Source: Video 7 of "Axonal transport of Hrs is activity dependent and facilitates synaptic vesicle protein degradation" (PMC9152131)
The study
The authors use live imaging of cultured rat hippocampal neurons to ask how Hrs, an early component of the ESCRT protein-degradation pathway, behaves in axons, whether neuronal firing affects it, and whether the kinesin motor KIF13A plays a part.

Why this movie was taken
It is the control-shRNA, vehicle-treated condition in a set of four movies (control shRNA or KIF13A knockdown shRNA, each with DMSO vehicle or 2 h of bicuculline/4-aminopyridine, drugs that raise firing). Neurons, 13-15 days in vitro, express EGFP-Hrs (shown in grey; bright spots are Hrs puncta) together with the scrambled shRNA shCtrl. Axons are isolated from cell bodies in a microfluidic chamber; the soma is to the right. Single panel, widefield epifluorescence, 40x objective, one frame every 5 s, 50 frames, clock printed from 0 to 245 s. No scale bar in the frames. The label reads "EGFP-Hrs-shCtrl Control".

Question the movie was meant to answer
Without added stimulation and with control shRNA, which Hrs puncta in the axon move or stay in place, and in which direction relative to the soma?

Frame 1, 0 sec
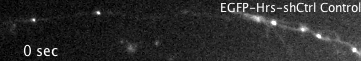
The axon in this chamber is carrying EGFP-Hrs, and its bright spots probably mark endosomes where the protein has gathered. Hrs is known from other work to bind the lipid PI3P on early endosomes through its FYVE domain, capture ubiquitinated membrane proteins, and recruit later ESCRT complexes that sort this cargo into multivesicular bodies for lysosomal degradation. Presynaptic terminals lie far from most degradative lysosomes, so the axon depends on transport. Its microtubules point plus-end outward, so kinesins such as KIF13A can carry vesicles away from the soma and dynein can bring them back. Here the scrambled shRNA should leave KIF13A intact and no drug raises firing, so the movie samples baseline Hrs behaviour.

At 0 s, Hrs is concentrated in discrete puncta over a faint axonal signal that probably includes unbound cytosolic protein. Several puncta lie along the brighter, soma-side stretch, while two well-separated ones sit on the dimmer distal stretch. The soma-side stretch may be thicker, better focused or joined by another neurite. Some puncta could be stationary pools at presynaptic boutons, but no synaptic marker is shown. A single frame cannot separate parked from moving puncta; displacement toward the soma would indicate retrograde transport, and displacement away, anterograde.

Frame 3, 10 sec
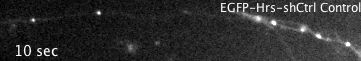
The axon is carrying one Hrs-bearing structure outward while the others stay parked. The punctum nearest the soma moves away from it along the axon shaft, a short step in the first 5 s and one more than twice as long in the next 5 s. It stays compact and bright, as expected if Hrs is travelling on a single vesicle or endosome rather than spreading by diffusion. Its neighbours hold position, so drift of the axon or stage cannot explain the shift.

Outward movement on plus-end-out microtubules points to a kinesin, possibly KIF13A, which should be intact here, though this movie alone cannot identify the motor. The change of pace could reflect a carrier just starting a run, or opposing dynein and tethering forces, but two steps are too few to tell. The remaining bright puncta, including the two distal ones, show no displacement beyond frame-to-frame jitter; they may be docked, perhaps at boutons, or merely pausing.

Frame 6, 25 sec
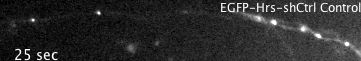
The outward-moving Hrs carrier does not keep up its run. The punctum nearest the soma holds still from 10 to 15 s, takes one short step outward by 20 s, then slips slightly back toward the soma by 25 s. The steady positions of its neighbours suggest this is more than stage drift, although the reversal is barely above jitter. My earlier picture of a carrier starting a run now looks too strong; saltatory movement with little further outward progress fits better. Kinesin and dynein on the same endosome could be competing, or a tether could be letting it shift only locally; the movie does not separate these.

The other bright puncta, including both distal ones, remain parked, so most Hrs here is stationary at this timescale. The outermost punctum of the soma-side group dims and softens slightly at 15–20 s and is back to its starting brightness by 25 s, without moving. So brief a dip gives no sign that Hrs is leaving that membrane; a small focus change or noise is enough to explain it.

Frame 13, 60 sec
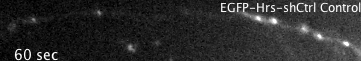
The axon's Hrs-bearing structures mostly stay parked over these 35 s. The punctum nearest the soma, which had stepped outward earlier, makes no new run; it holds its place through 60 s within jitter. With KIF13A expected to be intact and no added stimulation, long directed runs are evidently rare in this stretch, probably because most of these endosomes are tethered, or lack engaged motors. The second soma-side punctum from the distal end shifts a little sideways across the neurite by about 40 s while its neighbours stay put; that is not progress along the axon, and could be local movement of the neurite or of the endosome within it.

From 45 s both distal puncta dim and broaden together, to less than half their earlier peak by 60 s, and some soma-side puncta also soften, while the outermost soma-side punctum becomes more compact and slightly brighter. Simultaneous, opposite changes at separate sites fit a focus shift better than Hrs leaving or joining membranes. The outermost punctum's inner neighbour gains a faint shoulder on its distal side, which could be blur or a small Hrs pool beginning to separate, but no distinct carrier departs.

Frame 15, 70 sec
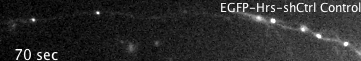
The axon's Hrs puncta remain parked over these 10 s, with no step clearly beyond jitter in either direction, including by the punctum nearest the soma that moved earlier. Both distal puncta regain compact, bright profiles, while the outermost soma-side punctum softens again. This reverses the change seen from 45 s and strengthens the focus explanation: Hrs probably stayed on these membranes throughout, with the outermost soma-side pool lying at a different depth, perhaps in a thicker region or an overlapping neurite.

That punctum's inner neighbour is again a single compact spot, so its earlier shoulder was more likely blur than an Hrs pool separating. With focus restored, the neurite between this spot and the middle soma-side punctum shows as two faint, nearly parallel strands rather than one. The puncta may therefore sit on two processes running together, or on a branch, and need not share one set of microtubules. Their persistence fits endosomes docked or tethered at fixed sites, possibly boutons, although a pause longer than this interval would look the same.

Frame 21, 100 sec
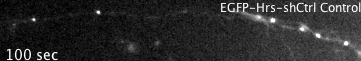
The axon keeps its Hrs-bearing structures parked for another 30 s. Both distal puncta and the bright soma-side ones hold within jitter of where they stood at 70 s. The punctum nearest the soma keeps the ground it gained in the first 20 s without adding to it, so that early outward movement was a short bout followed by a pause of more than a minute. This is consistent with tethering or with motors that are only occasionally engaged. KIF13A should be available here, so having the motor is evidently not enough to keep these pools moving at baseline.

The middle soma-side punctum tightens around 80–85 s, and by 100 s clearly shows a compact core with a dimmer patch on its soma side. The same pairing was already visible in the sharp frames at the start, so the patch is not a new event and I would not call it Hrs separating; a swelling or an adjoining faint process is likelier. The axon signal at the soma-side edge is unchanged, so nothing shows a new carrier entering this segment.

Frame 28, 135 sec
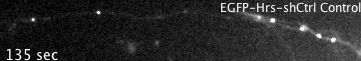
The axon's soma-nearest Hrs carrier resumes outward travel, now far enough to count as net anterograde transport. It creeps away from the soma from about 105 through 120 s, makes its largest step of this interval by 125 s, then slows through 130 and 135 s, having covered nearly half the gap to its next distal neighbour. It remains a single bright, compact spot throughout, and its neighbours hold place, so this is vesicular movement rather than diffusion or drift.

Creep, burst and slowing fit a kinesin pulling intermittently against dynein, tethers or a crowded shaft. KIF13A is a candidate, but the motor is not identified here. Any tether on this carrier is releasable, and the early steps were probably part of the same stop-and-go outward progress, interrupted by a pause of about 80 s.

The other bright puncta, including both distal ones, stay parked. The axon signal at the soma-side edge stays steady, so no second carrier follows this one in.

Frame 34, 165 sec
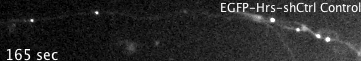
A second Hrs carrier steps outward, so anterograde movement here is not limited to one endosome. The middle soma-side punctum stays beside its dim patch through 160 s, then by 165 s its compact core has shifted away from the soma, leaving the patch behind. The patch is therefore a separate structure; it lies where two faint strands of the neurite converge, and the core has moved onto one of them, so it could be a swelling at a branch or crossing, or a residual Hrs pool. The abrupt departure fits release of a tether or motor engagement, probably a kinesin, though one step cannot show whether a run will follow.

The soma-nearest carrier makes one more outward step by 140 s, about as large as its biggest earlier one, then stops short of its neighbour and stays parked, with no fusion visible. It stops on a faint local thickening of the axon signal that was already there before it arrived, which suggests capture at a pre-existing site, perhaps a small varicosity, rather than a random halt or a block by the neighbour.

The inner distal punctum also shifts slightly outward at 160 s and holds, while the outer one creeps the same way; these small shifts could be axon movement. The remaining compact puncta stay parked.

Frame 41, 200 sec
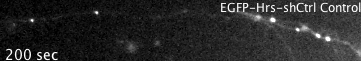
The axon's Hrs carriers are all parked again, and the middle soma-side punctum's outward departure has not become a run. After its step at 165 s it only jitters within a narrow range through 200 s, with no clear net progress: it shifted locally and stopped. A motor that engages briefly before detaching, or a carrier caught again by a tether, would both give this pattern.

The dim patch it left stays in place on its soma side for the whole 35 s, neither following the core nor fading. That favours a fixed feature, such as an axonal swelling or overlapping process, though a residual Hrs pool remains possible.

The soma-nearest carrier also stays just short of its neighbour, still a separate spot with no visible fusion. Both distal puncta hold as well, so their earlier small shifts did not begin transport. At baseline, long pauses clearly outweigh movement here, even with KIF13A presumably present.

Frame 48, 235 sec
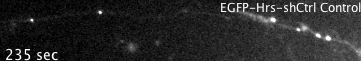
The axon now shows inward movement of Hrs, at two places. The inner distal punctum, parked through 220 s, moves toward the soma in three successive steps by 235 s, the first the largest. It stays compact while its outer neighbour holds position, so one endosome is moving rather than the whole axon shifting. On plus-end-out microtubules this points to dynein, probably after a tether was released or the motor balance tipped, though no motor is labelled. It more than reverses the slight outward shift at 160 s, so that pool was paused, not permanently docked.

The outermost soma-side Hrs signal also shifts toward the soma. From about 205 s its brightest part sits slightly further in, stays there through 230 s, and by 235 s a dim leading part has jumped most of the way to its inner neighbour, while the original site loses signal. Loss at one end with gain at the other, beside neighbours that hold place, fits a dim Hrs carrier leaving this pool inward better than a focus change, although the parts are too diffuse to resolve a single vesicle.

The other bright puncta stay parked, including the soma-nearest carrier. Baseline axonal Hrs thus moves in both directions, in brief bouts.

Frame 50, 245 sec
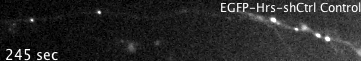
The axon probably carries a dim Hrs structure inward past a parked one. The leading part of the outermost soma-side signal, close to its inner neighbour at 235 s, is gone from the gap by 240 s as that neighbour becomes larger and brighter. At 245 s the neighbour returns to size and a distinct faint spot lies on its soma side. The successive positions fit one carrier passing the parked punctum without lasting fusion, which on plus-end-out microtubules suggests dynein. The two overlap at 240 s, so contact followed by budding of a different vesicle is not excluded, and the spot is seen in only one frame.

The middle soma-side carrier edges outward in two small steps, ending barely beyond the range it had occupied since 165 s, too little to call a new bout. Its dim patch again stays behind, favouring a fixed feature of the axon. The inner distal punctum edges back outward in two small steps, so its inward excursion has not become a sustained retrograde run; competing motors or a slack tether could explain this. Its outer neighbour holds still.

Over the movie, most Hrs puncta are parked at any moment; two make net outward progress, and inward movement is late and brief.

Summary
Hrs probably marks axonal endosomes, where it is known to gather ubiquitinated cargo for ESCRT sorting. Their motion probably reflects a balance among kinesin, dynein and tethering. In this unstimulated axon, where KIF13A should be intact, most compact Hrs puncta are parked at any moment. The soma-nearest punctum steps outward between 0 and 20 s, pauses for about 80 s, then travels outward again from about 105 to 140 s and stays just short of its neighbour. The middle soma-side punctum leaves a dim patch at 165 s and remains outward of it; its late steps add little, so one clear displacement is the safe reading. The inner distal punctum shifts slightly outward at 160 s, moves toward the soma by 235 s, then edges back, finishing near its starting place. From about 205 s the outermost soma-side signal shifts toward the soma, and between 235 and 245 s a dim part of it probably passes its parked inner neighbour. Dimming of both distal puncta from 45 s, reversed by 70 s, was probably focus, not Hrs loss.

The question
The movie answers this partly. Two puncta make net outward (anterograde) progress: the soma-nearest one clearly (0, 60, 100 and 200 s), and the middle soma-side one over a distance several times shorter (100 versus 200 s). One dim carrier probably moves toward the soma (retrograde) at the end, from the outermost soma-side pool (200 s) to the soma side of its neighbour (245 s); it overlaps that neighbour at 240 s, so its identity is inferred. The inner distal punctum moves both ways with little net change. The punctum between the two outward movers stays parked; the middle punctum's distal neighbour shifts mainly sideways, and the outer distal one creeps outward too little to call transport. The same laboratory has scored directed movement of axonal ESCRT puncta as at least 4 µm net (PMC11871287); without a scale bar these displacements cannot be placed on that criterion. One axon over 245 s cannot establish typical proportions, KIF13A dependence or an effect of firing. The companion KIF13A-knockdown vehicle movie also shows mostly parked puncta, so parked puncta alone do not separate the conditions.

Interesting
1. The soma-nearest carrier stops at 140 s on a faint thickening of the axon signal that was there before it arrived, beside a parked punctum and without visible fusion. This suggests capture at a pre-existing varicosity or docking site; confidence is low to moderate, from one event. Imaging EGFP-Hrs with a presynaptic marker would test whether carriers preferentially stop at boutons.

2. The middle punctum departs at 165 s but its dim patch, present from the start, persists to 245 s. Two faint strands of the neurite meet at the patch, and the punctum moves onto one of them. The patch is probably a swelling at a branch or crossing, though Hrs left on another membrane is possible. Confidence that they are separate structures is fairly high. A cytosolic fill plus a PI3P or Rab5 marker would distinguish these.

3. A dim Hrs structure probably passes a parked Hrs punctum inward between 235 and 245 s. If so, a parked endosome need not block the axon to others; alternatively the two touch and exchange membrane. Confidence is moderate for inward movement of signal, low for passage of a single vesicle. Faster imaging of photoactivated Hrs in one pool, with and without acute dynein inhibition, would decide.

4. The inner distal punctum goes out, in, and back near its starting place. This could reflect an elastic tether or motor competition; confidence is low because the excursions are small and local axon movement is possible. Faster imaging with an axon fill, plus acute dynein inhibition or actin disruption, would help.

